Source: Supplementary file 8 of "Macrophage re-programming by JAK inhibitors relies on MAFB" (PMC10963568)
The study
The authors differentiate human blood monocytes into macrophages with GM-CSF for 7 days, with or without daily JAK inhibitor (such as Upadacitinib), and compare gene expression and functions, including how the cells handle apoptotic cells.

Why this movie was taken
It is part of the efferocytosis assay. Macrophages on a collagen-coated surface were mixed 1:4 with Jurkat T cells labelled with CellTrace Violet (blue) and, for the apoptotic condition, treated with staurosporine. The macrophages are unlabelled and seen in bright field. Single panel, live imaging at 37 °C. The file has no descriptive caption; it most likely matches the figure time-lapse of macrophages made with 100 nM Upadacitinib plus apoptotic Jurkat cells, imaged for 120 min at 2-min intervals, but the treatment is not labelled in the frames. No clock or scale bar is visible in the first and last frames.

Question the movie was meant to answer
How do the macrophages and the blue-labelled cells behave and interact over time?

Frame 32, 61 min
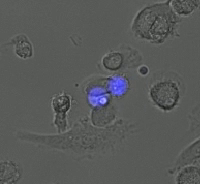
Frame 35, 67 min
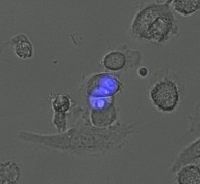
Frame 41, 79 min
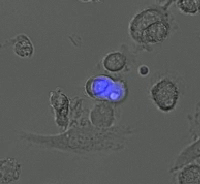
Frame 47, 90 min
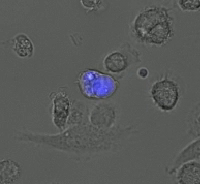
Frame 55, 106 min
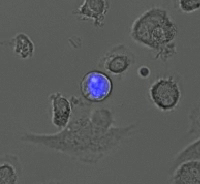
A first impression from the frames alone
Two labelled prey collapse into one patch, leaving part of the label hard to account for. Seen: at 81-85 min two labelled bodies lie side by side. From 85 to 92 min the first prey's side turns coarsely granular and dimmer, while the second stays smooth. By 94-98 min there is one round body with a single labelled patch not much larger than one starting Jurkat cell, and no labelled cell is seen leaving. Inference: the prey are stacked vertically, or the first corpse broke down or leaked dye within minutes, or the granular side is macrophage cytoplasm replacing a prey that slid under. Rapid loss of one corpse beside an intact one would imply that two phagosomes in one cell mature out of step. Clipped signal prevents a decision here.

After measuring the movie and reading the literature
Two swallowed cells overlap; little label lost
In the one macrophage filmed swallowing two stained dead cells, the stains seem to merge into one patch most likely because the cells overlap in the view; the summed stain stays well above what losing one cell would leave.

One macrophage, in one movie, takes in two dye-labelled apoptotic Jurkat cells. At about 81-90 min they lie side by side; by 96-98 min one labelled patch remains. The first reader asked where the second cell's label went.

What cannot be tested comes first. There is no z-stack, raw data, second colour or pH marker, no second such cell, and no free labelled cell after enclosure to measure bleaching. Overlap in depth is an inference.

The sequence is real. From frame 44 the left body turns granular and dimmer while the right stays smooth, and the pair is one round body by frame 50. By eye, the granular prey is the one touched second but enclosed first.

Most of the label is still there. Summed signal falls about 0.8% per frame before the merge; against that trend frames 45-54 stand at 0.83-0.96, depending on the fitting window. Loss of one prey would give about 0.5. Even with no bleaching after frame 37, frame 47 keeps 0.85 and frame 51 keeps 0.80. Frames 45-48, where the granular side is plainest, have only 1-2% clipped pixels, and that side holds 42-47% of the label.

Overlap reproduces the single patch. In 3 of 3 merged frames, fits made from frame 47's two bodies, shifted and clipped, halve their error when the left prey is kept (9.8-11.3) rather than removed (19.6-20.4); 75% to 110% retention fits about equally. The pair also overlapped at frames 38-40, with similar falls in area and rises in clipping, and then reappeared as two. No label appears elsewhere and nearby objects keep their sharpness through the merge.

Several measurements do not fit full conservation. At frames 47-48 the granular prey is at 0.78-0.88 of expectation and its neighbour at 0.97-1.05, but shifting the boundary 1.5 pixels changes this as much. The decline before the merge is not clean bleaching: median brightness falls only 0.3% per frame. Clipping at frame 51 is lower than a half slide predicts. After frame 56 the label falls faster, for unknown reasons. A partial loss, or different digestion stages, is therefore open but unshown.

The paper prints this cell in Fig. 4C, including two bodies and then one patch, as an example of uptake; the passages read do not discuss the merge. Successive uptake with unsynchronised maturation is already reported (PMC7612538). Rapid loss of a whole corpse is not supported; overlap is the likely cause.

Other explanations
1) Whole first corpse broke down or lost its dye at the merge: contradicted by the summed label and by 3 of 3 merged-frame fits. 3%.
2) Partial loss (about 10-25%) from the granular prey, with overlap: for, its 0.78-0.88 at frames 47-48 against 0.97-1.05 for the neighbour, and the fall of the sum at frames 42-45; against, the boundary uncertainty is as large, and the sliding neighbour covers it. Not excluded, 25%.
3) Different stages of maturation in the two prey: texture differs for frames 44-48 in 1 cell. Mechanism untested; grain may be macrophage cytoplasm or focus. 12%.
4) Granular side is macrophage cytoplasm alone: no, it holds 42-47% of label. Cytoplasm above or below the prey: possible, 50%.
5) Prey expelled: no label elsewhere in 27 of 27 frames, 36-62. 1%.
6) Global focus change: a stationary dark body and a neighbouring macrophage keep similar sharpness, frames 41-54. Local height change not excluded.
7) Late loss after the event: 0.93 of trend at frame 56 to 0.73 at frame 62; the neighbour's edge contrast rises slightly then. Focus, overlap, quenching and digestion not separable.
Items 2-4 may coexist with overlap.

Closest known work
Nearest: PMC7612538 (opened by passages). CharON reporter: macrophages engulf several corpses in succession, uptake is 'not always synchronized' with acidification, and phagosomes in one cell can fuse. Same: several corpses in one phagocyte. Differs: pH reporter, mainly Drosophila embryo, plus J774 with Jurkat. What is left as new: at most one further, unproven example in a human JAK-inhibitor-treated macrophage.
PMC9184625 (opened by passages): apoptotic Jurkat in mouse macrophages; GFP loss reads digestion while CellTrace Violet measures engulfment. Not two prey in one cell.
PMC11024195 (opened by passages): epHero; says dye labels do not sufficiently separate engulfment from acidification, the limit that applies here.

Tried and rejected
Two-ellipse censored fit per frame: degenerate during overlap (its per-prey totals swing at frames 38-43 and after 49), not used. Automatic macrophage footprint: failed at frames 41-49 in both methods, so rounding is by eye. Bleaching rate from pixel quantiles: gave +0.3 to -0.7%/frame depending on quantile, so no clean bleach constant; the no-bleaching worst case is given instead. Fig. 4C blue panels: no pixel access, display rescaled. Supplementary file 2 page 2 could not be shown; its text was read.

